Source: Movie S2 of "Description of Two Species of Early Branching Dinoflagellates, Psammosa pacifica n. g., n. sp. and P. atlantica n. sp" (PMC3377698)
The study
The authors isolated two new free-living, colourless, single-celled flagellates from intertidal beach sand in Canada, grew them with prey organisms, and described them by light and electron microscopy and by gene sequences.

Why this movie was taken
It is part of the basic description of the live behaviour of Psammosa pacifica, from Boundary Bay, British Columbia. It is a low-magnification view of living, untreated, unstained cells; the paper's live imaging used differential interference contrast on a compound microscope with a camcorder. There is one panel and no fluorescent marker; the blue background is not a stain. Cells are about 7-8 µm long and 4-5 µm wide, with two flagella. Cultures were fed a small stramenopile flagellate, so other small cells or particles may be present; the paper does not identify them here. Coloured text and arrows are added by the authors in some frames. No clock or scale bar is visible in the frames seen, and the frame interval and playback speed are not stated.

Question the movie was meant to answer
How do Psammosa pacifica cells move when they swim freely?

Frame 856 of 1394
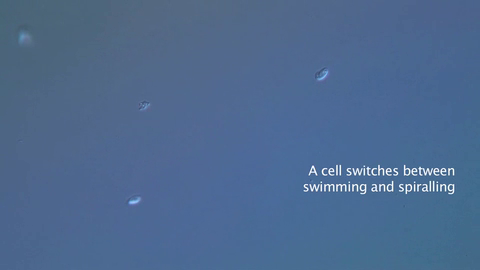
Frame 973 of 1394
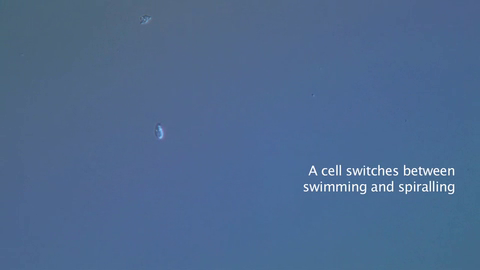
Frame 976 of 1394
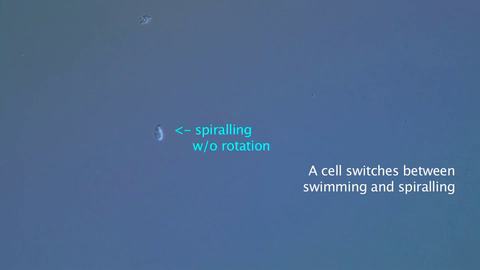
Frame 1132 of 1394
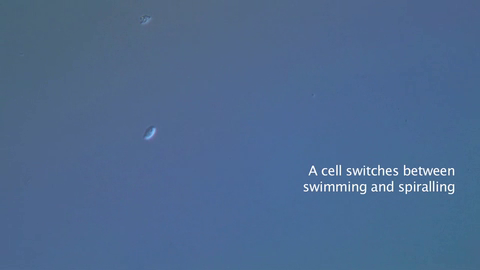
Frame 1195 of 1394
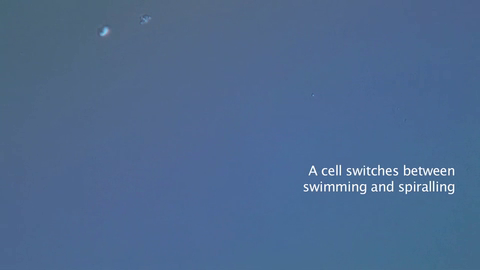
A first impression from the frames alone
One cell runs in wide clockwise curves but spirals in tight counterclockwise loops. Seen: the clearly followed runs bend clockwise as viewed (circles about three to five body lengths across), while both labelled spirals are counterclockwise and about one body length across or less. Inference: a run is therefore not just a loosened spiral. Either the sense of the turning bias changes, the cell shows its other face, or rolling near glass adds a separate curvature, as known for rolling bacteria near walls. A fixed opposite pairing of gait and turning sense would be a strong clue to how the two flagella share steering and roll.

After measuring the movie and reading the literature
One cell turns opposite ways in two gaits
One tracked Psammosa cell loops widely clockwise while rolling and circles tightly counterclockwise when it stops rolling, but two of the three other tightly circling cells in the same film go clockwise, so the sense of tight circling is not the same in all cells; the cause is untested.

The cause of the opposite turning could not be tested. Two attempts to tell which face of the cell is up failed, and height above the glass cannot be read from this movie. What follows separates what is seen from what is guessed.

Psammosa pacifica has two gaits, both labelled by the authors: swimming while rolling, and circling on the spot without rolling. In the one cell filmed switching between them, the first reader's observation is correct. Measured against a granular body steady to 0.4 px, 3 of 3 long runs curve clockwise as displayed (-1045, -150 and -598 degrees), in loops of roughly 3-7 body lengths. Run paths wobble, and unsmoothed single-step turns are mixed, so clockwise is their net sense. Both labelled spirals are counterclockwise in every measured step (44/44, 11/11, 10/10), as are two brief unlabelled loops before the first long run. Only every third frame was available, but a reversed reading would need about double the speed seen in runs, and the second spiral is sampled four to five times per turn.

The stronger idea, that gait and turning sense are tied together, fails across cells. Of three other circling cells, two go clockwise: the labelled one at 454-679, about 18 turns with pauses that settle the direction, and one at 379-451 that speeds up smoothly from rest. The third, at 1-82, is probably counterclockwise. Runs of other cells bend mildly both ways. Movie S3's single rolling cell curves clockwise in 8 of 8 passes; Movie S1's resting cell only swivels. Neither shows a switch.

A simple account is that an asymmetric cell (Figs 1, 2) carries a sideways steering bias: without rolling it circles tightly, in a sense set by which face is up, and rolling averages the bias away, leaving a weaker curve. Mixed circling senses fit this. A change in flagellar steering or a stable individual preference fits the one switching cell equally well. I put the face account at about one half.

The paper describes both gaits, placing tight circles on the bottom and rolling in the water column, but the passages read give no turning sense. The nearest printed result is Toxoplasma, which glides in counterclockwise circles on its side and clockwise arcs when it rolls. What is new here is one swimming individual with a similar opposition, and neighbours that break any general rule.

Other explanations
(1) Fixed as-viewed pairing of gait and turning sense in all cells. For: 3 of 3 runs CW and 2 of 2 labelled spirals CCW in one cell; S3 runs 8 of 8 CW. Against: 2 of 3 other circling cells go CW, both free of aliasing; two other runs bend CCW by 44 and 74 deg. About 0.03.

(2) Active change of flagellar steering bias between gaits, or a stable individual preference. For: consistency across bouts in the one cell. Against: nothing direct; flagella are not visible in S2 and there is one switching cell. The face test did not separate this from the leading account. About 0.3.

(3) Sampling alias or stage drift. Against: granule-referenced tracks, resolved slow steps, smooth spin-up and speed continuity. About 0.03 for the switching cell; about 0.1 for the 1-82 cell.

(4) Wall hydrodynamics alone for both gaits, as in bacteria. It predicts one sense on one floor, but circling occurs in both. Unlikely for the spiral, possible for the run, untested. About 0.1.

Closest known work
Nearest opened: PMC3906025. Toxoplasma tachyzoites glide in counterclockwise circles lying on one side, and in clockwise arcs while rotating about the long axis. Same: opposite sense of non-rolling circles and rolling arcs, in a related alveolate group. Differs: gliding, not flagellar swimming, and a stated fixed sense. What is left as new: the same opposition seen in one individual of a swimming flagellate, with other cells circling the other way.

PMC3377698 (source, opened): same two gaits and switch; no turning sense.
PMC4438609 (opened): E. coli circles CW near solid and CCW near air surfaces; boundary sets the sense of a rolling swimmer; different organism and propulsion.
PMC5029502 (opened): Psammosa flagellar roots; no turning in the passages returned.
PMC9068220, PMC7617974 (abstracts only): turning by two flagella in Phytophthora zoospores, rolling in Chlamydomonas; the pairing is not in the abstracts.

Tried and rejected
Stage motion: removed with the granular body. Aliasing: tested by step size, speed continuity, smooth spin-up and pauses; rejected for the switching cell and both clockwise spirals, less firmly for the 1-82 cell. Body-axis rotation modulo 180 and sharpness against step did not decide it. Body face: heading-aligned averages and the same with tilt removed do not tell which face is up; split-half agreement after tilt removal is poor for both switching-cell bouts (-0.20, -0.38), so this is a failed test, not evidence against a flip. Original full-rate file not available. Height above glass and flagella cannot be read in S2. Seven literature searches gave no direct match.

